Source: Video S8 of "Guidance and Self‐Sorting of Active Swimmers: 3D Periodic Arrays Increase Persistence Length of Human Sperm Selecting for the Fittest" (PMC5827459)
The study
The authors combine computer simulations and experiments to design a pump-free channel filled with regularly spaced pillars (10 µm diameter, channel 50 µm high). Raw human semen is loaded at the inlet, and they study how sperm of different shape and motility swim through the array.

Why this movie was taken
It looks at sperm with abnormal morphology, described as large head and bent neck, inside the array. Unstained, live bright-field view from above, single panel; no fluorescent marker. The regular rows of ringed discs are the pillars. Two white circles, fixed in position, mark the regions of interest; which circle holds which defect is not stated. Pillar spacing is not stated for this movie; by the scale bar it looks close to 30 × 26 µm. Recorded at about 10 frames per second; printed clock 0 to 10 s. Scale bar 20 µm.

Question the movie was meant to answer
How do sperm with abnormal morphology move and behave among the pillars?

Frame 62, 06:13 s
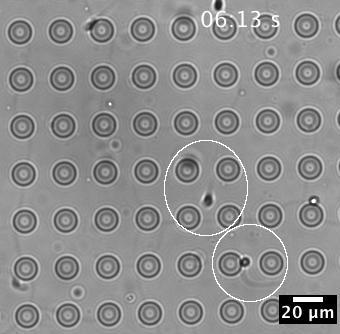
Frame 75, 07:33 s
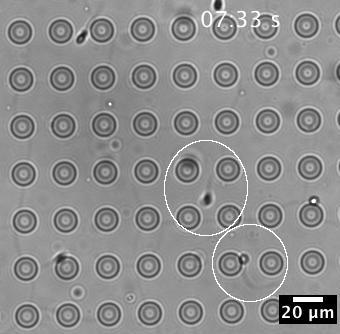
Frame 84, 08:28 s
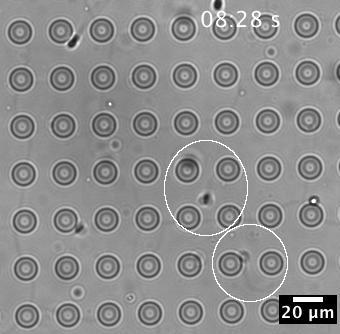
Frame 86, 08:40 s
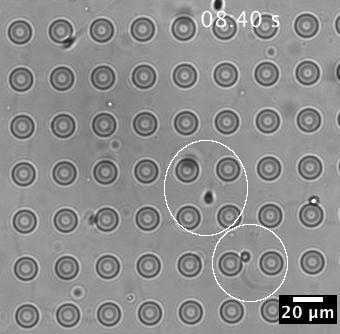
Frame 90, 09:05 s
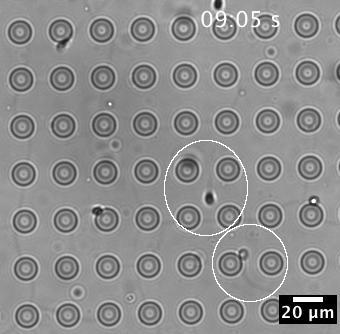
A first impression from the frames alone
The sperm slaloms along the lattice diagonal, passing successive posts on alternating sides. Frames: the cell passes beneath one post, up the near side of the next, from beneath to the far side of a third, up and over a fourth, and under a fifth. Its sense of rotation about the posts therefore appears to alternate (anticlockwise, clockwise, anticlockwise, clockwise, anticlockwise), while its net course stays close to the lattice diagonal. The notes treat each contact separately and do not report this order. Inference: a cell with a fixed turning bias should favour one sense, so the contact geometry probably sets the side. Paired opposite deflections could cancel and keep a sperm on a diagonal course. This is one cell and five contacts.

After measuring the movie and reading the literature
Sperm slalom follows from a diagonal path
A sperm crossing the pillar array does pass five posts on alternating sides, but any path that keeps to the diagonal gap between pillars does this (16 of 16 other diagonal tracks), so the alternation by itself says nothing about the cell or its contacts.

Not tested: a rotated lattice, a changed spacing and a pillar-free channel, so the cause of lane-keeping stays open. The one mechanism test I could run, turning away from posts in Video S5, came out without support.

The sighting itself is real. In frames 56-99 an uncircled sperm enters from the left edge and moves up and right, passing five posts. Tracking the head against refined post centres gives anticlockwise, clockwise, anticlockwise, clockwise, anticlockwise passage, 8-10 µm from each centre, the fifth incomplete (seen). There is no drift and there are no repeated frames.

The alternation is what a diagonal path gives. Two neighbouring diagonal rows border a lane with staggered posts, so whatever travels along it meets a post on the left, then the right, then the left. A straight line fitted to frames 68-99 runs at 50° (lattice diagonal 49°) and reproduces all five senses. Random straight lines within 8° of the diagonal alternate perfectly in 633 of 633 cases, and gently curved paths of one handedness (radius about 200 µm) in at least 99.7%; at 100 µm only 67% do. So the inference that a cell with a turning bias should favour one sense fails for all but strong bias.

In Video S5, 16 of 16 drawn diagonal tracks alternate at every step, 158 of 158. With a tight 14 µm contact radius, 6 of 150 steps do not. Six axis-parallel tracks gave 0 to 0.86. These tracks were picked as diagonal, so they test ordering and not locking. A second diagonal track in the main movie alternates too.

"Rotation" misleads. The heading turns away from the post at P2 (23±4°) and P3 (27±7°), but P4 (8±7°) is not clear. In S5, 92 of 166 contacts turn away, mean 2.9°; the same tracks shifted along the lane give 5.1±1.5°, so there is no excess. Cancelling deflections are thus a hint from two contacts of one cell.

The source paper says spacing anisotropy influences direction and that the array straightens paths. It plots diagonal tracks in Figures 1-3, Figure S1 and Video S5 without naming the order of sides; Figure S9 does not show it. Zigzag locking in disk lattices (PMC10873462) and scattering of Paramecium by pillars (PMC10206458) are published.

Verdict: a correct observation of one cell with an ordinary geometric cause.

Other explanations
1. Opposite deflections away from successive posts cancel and hold the course (about 20%). The test came out without support: in S5, 92 of 166 contacts (0.55) turn away from the post, mean 2.9°, and 11 of 16 tracks have a positive mean; but the same tracks shifted at random along the lane give mean 5.1±1.5°, and 56 of 60 shifts equal or exceed the real value. For: 2 of 3 usable contacts in the main movie turn clearly away (23±4°, 27±7°); the third does not (8±7°). Caveat: the S5 tracks are the authors' smoothed overlays, and the shifted null is imperfect because shifted paths may cross posts.
2. The cell orbits posts in alternating sense (under 5%). Against: at P2-P4 the bearing change does not exceed a straight line's and heading turns, where clear, are opposite. For: only P1 exceeds it (154 against 110°), while entering.
3. Independent chance choice of side (under 3%): 158/158 in S5, though the lane makes these steps non-independent.
4. Tracking or optical artefact (under 2%): head visible throughout, no drift or duplicates.

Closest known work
PMC5827459 (source, opened): nearest. Same device, diagonal tracks plotted in experiment and simulation; it does not score side of passage. What is left as new is only that bookkeeping, which follows from the geometry.
PMC10873462 (opened, passages): chiral and achiral active particles in disk lattices with an external field; directional locking and zigzag tracks. Differs: simulated or granular particles, imposed flow; achiral particles at high persistence do not lock.
PMC10206458 (opened, passages): Paramecium is passively scattered by pillars about 90% of the time, contact setting the exit angle. Differs: organism, scale, no sequence of sides.
PMC6336149 (not opened; abstract in search): circle swimmers following obstacle surfaces in disordered arrays.

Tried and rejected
Deflection away from posts as a general rule in S5: not supported (2.9° against 5.1±1.5° for shifted tracks, 166 contacts). Orbiting in alternating sense: rejected. First post lattice was offset about half a row, and the first null used contact radii near the half-lane width and left few lines; both redone. Automated orientation in S2 and S5 failed, so whether the angle follows the lattice at 22-22 is untested; by eye S2 has axial, diagonal and curved tracks. S5 diagonals were picked by eye and are the authors' drawn overlays, traced by minimum-cost path.

